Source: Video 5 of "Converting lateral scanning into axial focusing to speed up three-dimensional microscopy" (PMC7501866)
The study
The authors build an optical arrangement in which sideways scanning of a laser over a tilted mirror shifts the focus in depth, and try it in light-sheet and two-photon microscopes on cells, fixed brain tissue and zebrafish.

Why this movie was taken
It is a test on a fast-moving organ, the heart of a 2.5-day-old zebrafish embryo held in methylcellulose, with no experimental treatment described. The vascular marker Tg(kdrl:EGFP) is imaged by two-photon microscopy. Single panel, XY view; colour gives depth, not signal type: red is 0 µm, through yellow and green to blue at 55 µm. The movie is a reconstruction: XZ series of 1 s each were recorded one after another at 201 Y positions and aligned by heartbeat phase, so different parts of a frame come from different beats and alignment fringes are possible. About 6.4 ms per frame (156 volumes per second); the clock runs from 0 to 0.61 s. Scale bar 30 µm. Individual chambers are not labelled.

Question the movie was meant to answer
How do the shape, position and depth of the labelled heart change over time?

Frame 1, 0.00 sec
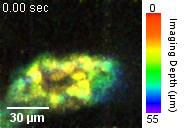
The labelled tissue is the endocardium, the thin endothelial lining of the embryonic heart, which expresses EGFP from the kdrl promoter. The contractile myocardium around it, the cardiac jelly between the two layers and the blood inside carry no label, so the muscle's work has to be read from how it deforms this lining. At about 2.5 days the zebrafish heart is known to be a looped tube: the atrium fills from the venous side and contracts first, then the ventricle ejects, usually two to three times a second. The 0.61 s clock should therefore hold roughly one or two beats, enough to ask how the lining narrows, shifts and changes depth within a cycle.

Now the endocardium forms a compact, elongated sac about 85 by 40 µm. Its brightest part lies some 15–25 µm deep, and one end curves away to 40 µm or more, as expected of a rounded chamber wall. Rounded patches roughly 10 µm across are probably crowded endocardial cell bodies. The dim gap among them may be lumen or a fold. The crowding could mean the chamber is partly contracted, but one frame cannot fix the phase or identify the chamber, and abrupt edges may reflect stitching between beats.

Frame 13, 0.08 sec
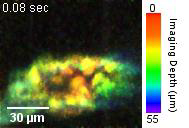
The chamber finishes contracting, then probably starts to fill. Until about 0.03 s the endocardium of its upper long side still creeps inward by 2–3 µm, so the sac was near the end of contraction at 0.00 s rather than partway through. From about 0.04 s one end moves outward, lengthening the lining by about 10 µm, while the opposite end shifts only 1–2 µm. The long sides begin to part after about 0.06 s, so lengthening leads widening.

The central cells also rise, from roughly 20 µm deep to about 15–17 µm, with cells toward the advancing end becoming shallower too. Dark gaps open between clusters that were packed together. Both changes would fit relaxing muscle followed by blood entering under pressure, with the thin endothelium spreading passively as the lumen swells. However, neither blood nor muscle is labelled. A tug or tilt from the neighbouring chamber could account for some of the lengthening and rise, and the chamber's identity remains open.

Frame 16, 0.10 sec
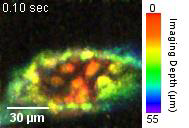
The chamber is still filling, and it now swells in width and depth as well as length. In about 0.02 s, endocardial cells of the upper long side move out by roughly 4–5 µm and those opposite by about 2.5 µm, so the width grows from about 28 to 36 µm, while the far end extends out of the field. The central cells rise to about 12–14 µm deep. The side cells stay near 20–25 µm, so the roof of the chamber is doming. This opposed, outward movement weakens the earlier idea of a tug or tilt from the neighbouring chamber, although some shift may add to it.

Cell bodies that overlapped at 0.08 s now separate. One near the upper long side resolves into a shallow oval cell and a deeper neighbour at the edge. Faint shallow EGFP persists between some of them, so those dim areas are probably thinly stretched endothelium over the lumen rather than true holes. Incoming blood pressing on relaxed muscle is the likely driver; the endothelium probably just yields.

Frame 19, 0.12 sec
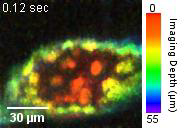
The chamber keeps filling fast, and its girth now grows most. Between matched cells on its two long sides, width rises from about 37 to 45 µm in 0.02 s, with no clear slowing. The expansion is lopsided: endocardial cells on the upper side move out by 5–6 µm, those opposite by only about 2–2.5 µm, and those at the closed end by about 2 µm. That opposite wall may be held by neighbouring tissue, or the whole chamber may also be shifting sideways. From the closed end a dim, deep signal that hardly moves continues out of the field, so the chamber may join other tissue there and 'closed' is only a label.

The roof cells rise by several micrometres more, to about 7 µm deep or less, while the side cells stay near 20–25 µm, so doming continues. The central clump resolves into two oval cells, and cells toward the open end slide several micrometres outward. Yet individual cell bodies barely enlarge, so the thin cytoplasm between them probably takes most of the stretch. The bright ovals are then probably the thick, nucleus-containing parts of flattened cells. Blood entering relaxed muscle remains the likeliest cause.

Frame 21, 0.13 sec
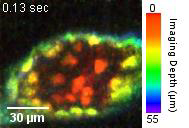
The chamber is still filling, with no sign of slowing: its width grows from about 46 to 52 µm in roughly 0.013 s. The endocardial cells of the upper long side again move furthest, 4–5 µm against about 2 µm opposite. Roof cells near the middle barely shift sideways, while the spacing on either side of them grows. That graded pattern argues against the whole chamber sliding sideways and favours stretch of the lining, with the opposite wall perhaps held by its neighbours.

Length shows a similar gradient. Cells at the closed end stay put, a mid-roof cell moves about 3 µm, and cells toward the open end move up to 5 or 6 µm, separating into a shallower and a deeper body. The highest roof cells rise little now, but cells around them become slightly shallower, so the dome is probably broadening. Entering blood pushing on relaxed muscle still fits best, although neither is labelled.

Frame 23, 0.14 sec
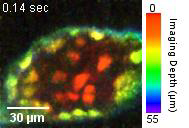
The chamber is still filling, perhaps a little more slowly. Width between matched endocardial cells on the two long sides grows from about 51 to 55 µm in roughly 0.013 s, and the upper side again moves further, about 3–4 µm against 1–2 µm opposite. Central roof cells now drift 1–2.5 µm toward the upper side too, so a modest shift of the whole chamber probably adds to the stretch. Cells flanking the closed end edge outward by only about 1 µm.

Toward the open end, one cell slides about 5 µm outward and becomes slightly deeper, as if carried around the chamber's curve, while the highest roof cells keep their depth. Expansion therefore seems to be spreading the wall rather than raising the dome. The two bodies I described as separating there now merge into a mottled patch, so that separation is uncertain; misalignment between beats could cause the mottling. Blood loading relaxed muscle remains the likely driver.

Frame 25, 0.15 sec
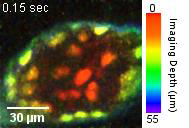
The chamber is still filling, and the slowing I suggested at 0.14 s is not borne out: width between matched endocardial cells on the two long sides grows from about 55 to 59 µm in roughly 0.013 s, much as before. The lining also stretches lengthwise. Three neighbouring cells along the opposite side spread from about 20 to 22 µm end to end, and cells near the open end move 3–4 µm outward, while the closed end shifts by less than 1 µm.

Central roof cells now travel 2–3 µm toward the upper side, almost keeping pace with it, so most of the new width opens between the roof and the opposite wall. Cells between the roof and upper side become a few micrometres deeper as they move. This suggests that the chamber is rolling slightly around its long axis while it swells, perhaps as its neighbour contracts and pulls on it. Uneven stretch carrying cells over the curve is also possible.

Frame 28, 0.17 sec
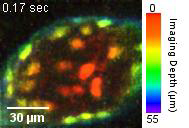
The chamber is still filling, but its widening is starting to slow: the distance between matched endocardial cells on its long sides grows from about 59 to 65 µm in roughly 0.02 s, about 300 µm per second against nearly 400 in the interval before. Relaxed muscle and a stretched wall may be starting to resist further blood entry, although pressure is not measured. The upper-side cells travel about 5 µm, roof cells 3–4 µm in the same direction, and opposite-side cells no more than 1–1.5 µm the other way. The three opposite cells also spread from about 22 to 23 µm end to end, so this lining is still stretching.

Cells between the roof and upper side deepen by about 4–6 µm while the roof crest keeps its depth. Opposite-side cells do not rise, as simple rolling would require, so the rolling I proposed at 0.15 s now looks secondary. More likely, the swelling wall carries cells down over its curve, with some sideways displacement of the chamber. Supporting that shift, closed-end cells move 2–4 µm toward the upper side but only about 1 µm outward. The mottled patch near the open end slides outward and loses its shallow part, fitting the same spreading. Blood entering relaxed muscle probably still drives this.

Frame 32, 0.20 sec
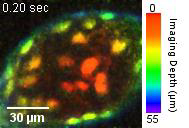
The chamber is still filling, but its expansion has clearly slowed. Width between matched endocardial cells on the two long sides grows from about 65 to 69 µm in roughly 0.025 s, little more than half the rate of the interval before. This supports growing resistance from the muscle and the stretched wall, or a falling inflow, although pressure and flow are not measured.

Upper-side cells move 4–5 µm and roof cells about 3 µm the same way, while opposite cells hardly move outward. The three opposite cells drift 2–3 µm toward the open end and spread by only about another 1 µm end to end, so this wall is now being carried more than stretched. The roof stops rising. Cells between it and the upper side deepen by a few micrometres, and upper-edge cells deepen further. Depth changes among the opposite cells are small, so displacement plus spreading over the curve still fits better than a clean roll.

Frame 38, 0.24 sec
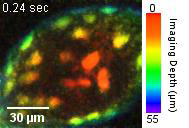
The chamber is nearing full, and the slowing seen since 0.17 s continues. Width between matched endocardial cells on the two long sides grows only from about 69 to 72 µm in nearly 0.04 s, roughly half the previous rate. A falling pressure difference between incoming blood and the chamber, or stiffening of the stretched wall, could explain this, although neither is measured.

Displacement now dominates. Upper-side cells and the nearby roof cells travel 3–4 µm the same way and keep their spacing, so this part of the lining is carried almost as one sheet. The extra width opens between the roof and the opposite wall, whose cells no longer move outward but slide about 2 µm toward the open end. Length grows by only about 2 µm.

The roof crest keeps its depth, while several upper-side cells deepen slightly and the opposite cells do not rise. A tug from the neighbouring chamber may therefore be adding to late filling, without a clear roll.

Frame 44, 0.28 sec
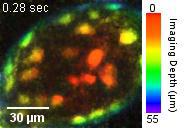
The chamber reaches its greatest girth and probably begins to contract around it while its length is still growing. Width between matched endocardial cells on the two long sides creeps up to about 74 µm by 0.26 s, then stops. In the last 0.015 s upper-side cells turn back and opposite cells move inward, so the two sides start to converge, as yet by less than 1 µm.

Lengthwise, the displacement is graded: closed-end cells barely move, while roof cells advance about 3 µm and the upper-side cell nearest the open end about 5 µm. Spacing between the two ends therefore grows by about 4–5 µm, so the lining is stretching as well as drifting. Several roof cells move fastest in those same final frames, up to about 1.5 µm per frame.

Lengthening at the moment the girth turns would fit muscle around the chamber starting to shorten and pushing blood toward the open end. Traction from a contracting neighbour could also do this, and neither is labelled. The continued stretch also weakens my suggestion that wall stiffening alone slowed filling. The roof remains shallow, though one roof cell nearer the open end develops a slightly deeper edge, perhaps tilting over the curve.

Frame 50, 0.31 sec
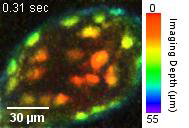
The chamber is now contracting. Endocardial cells of its two long sides, which had just begun to turn at 0.28 s, converge steadily and narrow the girth by about 6 µm, to roughly 67–68 µm, in nearly 0.04 s. Upper-side cells move in by 2–4 µm and opposite-side cells by about 3 µm. This two-sided approach argues against displacement alone. It fits shortening of the unlabelled myocardium, which would press on the lining through the cardiac jelly and squeeze the blood inside.

Length peaks at about 0.28–0.29 s, a little after girth, and then falls by about 4 µm. Closed-end cells, previously almost anchored, now move 2–4 µm inward, and roof cells drift a similar distance toward the open end. The cell nearest that end first continues outward, then turns back, so the reversal is not simultaneous everywhere. Two roof cells toward the open end deepen most, by roughly 5 µm or more, so the dome is sinking there first, whereas roof cells near the closed end become slightly shallower if anything.

The lengthening at 0.28 s therefore probably belonged to the start of this contraction rather than to traction by a neighbour. Blood flow is still unseen, so ejection is inferred.

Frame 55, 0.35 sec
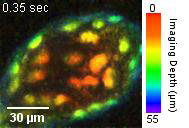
The chamber is now clearly contracting in both girth and length. Endocardial cells of the two long sides converge from about 68 to 62 µm in nearly 0.04 s, a fairly steady pace, with upper-side cells moving 3–5 µm and opposite cells about 2 µm. Length, falling since about 0.29 s, drops by another 5 µm or so, but now from both ends: cells near the open end, late to reverse at 0.31 s, retreat 2–4 µm while closed-end cells advance about 2 µm. Roof cells that had been drifting toward the open end also turn back.

Inward motion from all sides fits shortening muscle around the lining and makes traction by a neighbour unlikely as the main cause. Several roof cells toward the open end deepen by a few micrometres, while some rim cells there become slightly shallower. The dome is therefore probably flattening as the wall draws back over its curve, the reverse of filling. The lumen must be shrinking, so blood is probably leaving, though its flow and direction are unseen.

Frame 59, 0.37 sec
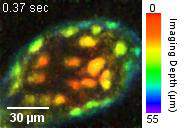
The chamber keeps contracting, slightly faster in girth: its long sides converge by about 5 µm in roughly 0.025 s. Upper-side endocardial cells move in 3–4 µm and opposite cells 1–2 µm, the same lopsidedness as in filling, so the opposite wall is probably held by its surroundings throughout the cycle. Roof cells follow the upper side by 1.5–3 µm, retracing their filling path. Length falls by about 4 µm, mostly at the open end, as closed-end cells advance only about 1 µm.

The three opposite cells draw together from about 25 to 23 µm while retreating toward the closed end, so this lining is shortening as well as being carried. The stretched cytoplasm between cell bodies is probably recoiling as the unlabelled muscle shortens. Several roof cells, especially nearest the open end, deepen by another 1–2 µm, supporting the flattening dome. The inward motion is spread across the interval, without a visible pause, and probably continues to expel blood.

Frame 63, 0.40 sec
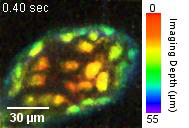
The chamber is still contracting at a steady, perhaps slightly faster pace: its long sides converge by about 6 µm in roughly 0.025 s. Endocardial movement is graded across the chamber, from 4–5 µm at the upper side through 2–4 µm among most roof cells to 1–2 µm opposite. Neighbouring cells therefore crowd together, so the lining is being compacted as well as carried, probably by shortening of the unlabelled muscle around it.

Length falls by about 4–5 µm, again mostly from one end, and the three opposite cells draw in from about 23 to 22 µm. Several roof cells deepen by another 1–3 µm, so the dome keeps flattening. With girth, length and height all shrinking, blood is probably still leaving.

At the end I called open, the deep endocardial rim now curves around within view. That end is probably a rounded wall previously cut off by the field, although an outlet at another depth remains possible.

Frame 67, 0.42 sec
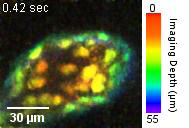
The chamber is still contracting steadily, perhaps slightly slower than in the last interval: its long sides converge by about 5 µm in roughly 0.025 s, without a visible pause. Upper-side endocardial cells move in 3–4 µm and opposite cells 1–2 µm, while the far, rounded end retreats 3–4 µm and closed-end cells advance less than 1 µm. The lining is therefore still drawn mainly toward its less mobile walls, probably by unlabelled muscle squeezing against tethered tissue.

Compaction is no longer uniform. The three opposite cells keep their span of about 21–22 µm while being carried 2–3 µm toward the closed end, so recoil there has probably paused. Roof cells near the rounded end instead crowd together, two of them now nearly touching, and deepen by 1–2 µm as the dome flattens. Rim cells at that end become slightly shallower. Faint, mottled EGFP among the crowded cells may be slackening endothelium beginning to fold, though beat misalignment could look similar. Blood is probably still being expelled.

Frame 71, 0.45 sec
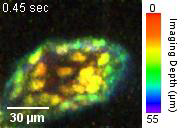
The chamber is still contracting without a visible pause, and the slight slowing suggested at 0.42 s has not continued: its long sides converge by about 6 µm in roughly 0.025 s, to about 39–40 µm. That is close to the width recorded early in filling, so much of the girth gained has now been reversed. The unlabelled muscle is probably still shortening and expelling blood.

Upper-side endocardial cells again move furthest, about 3–5 µm against 1–1.5 µm opposite, while the rounded end retreats 3–4 µm and the closed end scarcely moves. The three opposite cells keep a span of about 20–21 µm as they are carried toward the closed end, so recoil there remains largely paused.

Roof cells near the rounded end now overlap in a tight cluster, showing that the lining compacts most there. Some roof cells deepen by perhaps 1–3 µm, particularly toward the closed end, so dome flattening is spreading. The central roof cell keeps its depth, so the roof is not sinking evenly.

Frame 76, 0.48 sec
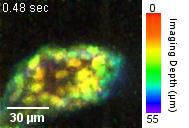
The chamber is still contracting, with no sign yet of relaxation: its long sides converge by another 6 µm or so in about 0.03 s, to roughly 33 µm. This is narrower than at 0.10 s in filling, so the unlabelled muscle has taken the lining back past that stage and is probably in the later part of ejection.

Upper-side endocardial cells move inward about 5 µm and nearby roof cells 2–4 µm, while the opposite side moves only 1–2 µm. The three opposite cells keep a span of about 20–21 µm but are still carried some 3–4 µm toward the closed end, slipping beneath the shallower roof cluster in this view. At the rounded end, cells retreat about 4 µm, and a shallower cell there comes to overlap its deeper neighbour. The roof cluster just inside moves 3–4 µm the same way, so this end is being carried inward as well as compacted.

The central roof cell, which kept its depth until 0.45 s, now deepens by perhaps 2–3 µm. Dome flattening has therefore reached the crest, as expected if blood is still leaving, though flow remains unseen.

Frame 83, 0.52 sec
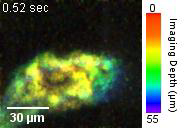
The chamber is still contracting, probably close to its smallest size, and narrowing more slowly: its long sides converge by about 5 µm in nearly 0.04 s, to roughly 27–28 µm. Upper-side endocardial cells supply nearly all of this, moving in 4–6 µm against about 1 µm opposite, while cells at the rounded end retreat 4–6 µm.

The upper wall no longer closes evenly. A shallow notch deepens steadily between two cell clusters, probably because slack lining is buckling inward as the unlabelled muscle shortens, although uneven muscle shortening is also possible. Roof and upper-side cells now merge, leaving only a small dim area around the fading central roof cell.

Several upper-side cells become shallower by a few micrometres while some roof cells toward the closed end deepen, so the filling dome has largely flattened. Size, crowding and depth now resemble those at 0.00 s, supporting a partly contracted start and suggesting a cycle of roughly half a second. Ejection is probably nearly over, but relaxation has not begun.

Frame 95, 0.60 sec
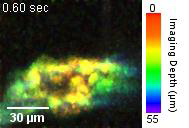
The chamber finishes contracting and then begins to fill again, starting a second beat. Until about 0.57 s the upper-side endocardium still creeps inward by about 4 µm, while the rounded end stalls. From about 0.57 s the rounded end moves outward by roughly 10 µm while the closed end barely shifts. The notch in the upper wall keeps its depth of about 4 µm to the end of contraction and only starts to shallow once the lining lengthens. That fits slack lining being pulled flat again.

Lengthening again leads: the long sides are still only about 25 µm apart, and both have shifted in the same direction. Near the rounded end, crowded cells separate and one oval body reappears. Deep endocardium there becomes several micrometres shallower, and some roof cells also rise as the central dim area widens. The unlabelled muscle is therefore probably relaxing there and blood re-entering, although a pull from the neighbouring chamber could help lengthen it.

This repeats the late inward creep, lengthening and rise of 0.00–0.08 s. Matching states recur after about 0.535 s, or nearly two beats per second. The chamber's identity remains unresolved.

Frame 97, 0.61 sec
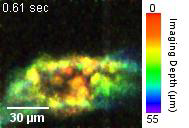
The chamber's second filling is now clearly under way, and girth joins the lengthening. In about 0.013 s, endocardial cells of its two long sides move apart by roughly 2 µm each, instead of shifting together as before 0.60 s. The oval cell near the rounded end slides about 2 µm outward, and closed-end cells edge about 1 µm the other way.

The roof also domes: central cells rise by perhaps 3 µm to about 15 µm deep, and a still shallower cell beside them becomes distinct. Packed upper-side cells separate as the lining spreads. Opposed movement with a rising roof makes a neighbour's pull less likely as the main cause, and fits blood entering relaxed muscle, both unlabelled.

This matches the first filling at 0.08 s, again giving a cycle of about 0.535 s. Because each frame combines several beats, true beat-to-beat variation cannot be judged here. The movie ends before this filling is complete, with the chamber still unidentified.

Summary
The endocardium, labelled through kdrl:EGFP, lines a heart chamber whose unlabelled muscle squeezes it and whose unlabelled blood probably stretches it. At 0.00 s the lining is near the end of a contraction, and it creeps inward a little more until about 0.03 s. It then expands. Lengthening leads (from about 0.04 s), and widening and doming follow (0.08–0.17 s). Width between its long sides rises from roughly 25 µm to a peak near 74 µm at about 0.26 s. Widening is fastest, at about 400 µm per second, around 0.10–0.15 s, slows from about 0.17 s and creeps after 0.20 s. The roof rises from roughly 20 µm to about 5 µm deep or less.

The long sides begin to converge at about 0.27 s, probably because the muscle is contracting. Length peaks slightly later, near 0.29 s, and then falls too. Cells crowd together and the dome flattens while the girth narrows at a nearly constant 200 µm per second or so. The chamber is narrowest at about 0.57 s, with a notch in one wall that forms late in contraction and flattens on refilling. From about 0.57 s it lengthens, and by 0.61 s it widens and domes again. Narrowing takes about 0.3 s, but most of the widening takes only about 0.13 s. Wall motion faster in relaxation than in contraction has also been measured in the zebrafish ventricle at 2–5 days (PMC2291041), though this does not identify the chamber. Ejection is inferred, because flow is unseen.

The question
The movie answers this clearly for shape and depth within one cycle, but only partly for the whole heart. The labelled chamber changes from a crowded, elongated sac (0.00 s) to a broad dome (0.14 and 0.28 s), shrinks again (0.42 s) and begins refilling (0.61 s). Width changes about threefold and the roof's depth by some 15 µm. One long side travels much further than the other, so the chamber's centre shifts as it swells. The cycle is about 0.535 s, or 112 beats per minute, and only about 1.15 cycles are shown. A companion recording of whole volumes in real time shows what looks like the same chamber repeating at the same rate over some 20 s, so the cycle is not an artefact of the alignment. The rate is somewhat below the 137–141 per minute reported at two days (PMC13262856, PMC2291041). Temperature or handling might explain this, but neither is given. The field cuts off the chamber at its fullest, its identity is unknown, and phase-aligned reconstruction hides beat-to-beat variation.

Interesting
1. One long side moves little across the chamber, and the closed end moves little along it, in both filling and contraction. They may be tethered to the pericardium or a neighbouring chamber. A dim, deep, nearly motionless signal runs from the closed end out of the field, so that end may join other tissue. The asymmetry is clear, its cause uncertain. A wider field with labelled myocardium and pericardium, or laser cutting of attachments, would test this.

2. Some endocardial cell bodies on the roof enlarge by only about a fifth to a half during filling, while areas marked out by neighbouring roof cells grow by about 1.7- to 2.3-fold. Thin cytoplasm probably takes most of the strain, partly sparing the nuclear region. I am moderately confident, although dim membranes are poorly resolved and cells tilt out of plane. Membrane and nuclear reporters, with strain measured per cell, would test it.

3. Length and girth are out of step. The rounded end leads expansion, moving out at about 0.04 and 0.57 s before the sides part, yet it is still moving out at 0.28 s when the sides have begun to converge. This could reflect the direction of electrical spread, blood pushed along the chamber or a neighbour's pull. I am only moderately sure of the order, since stitching between beats could distort timing. Myocardial calcium imaging with labelled blood cells would separate these.

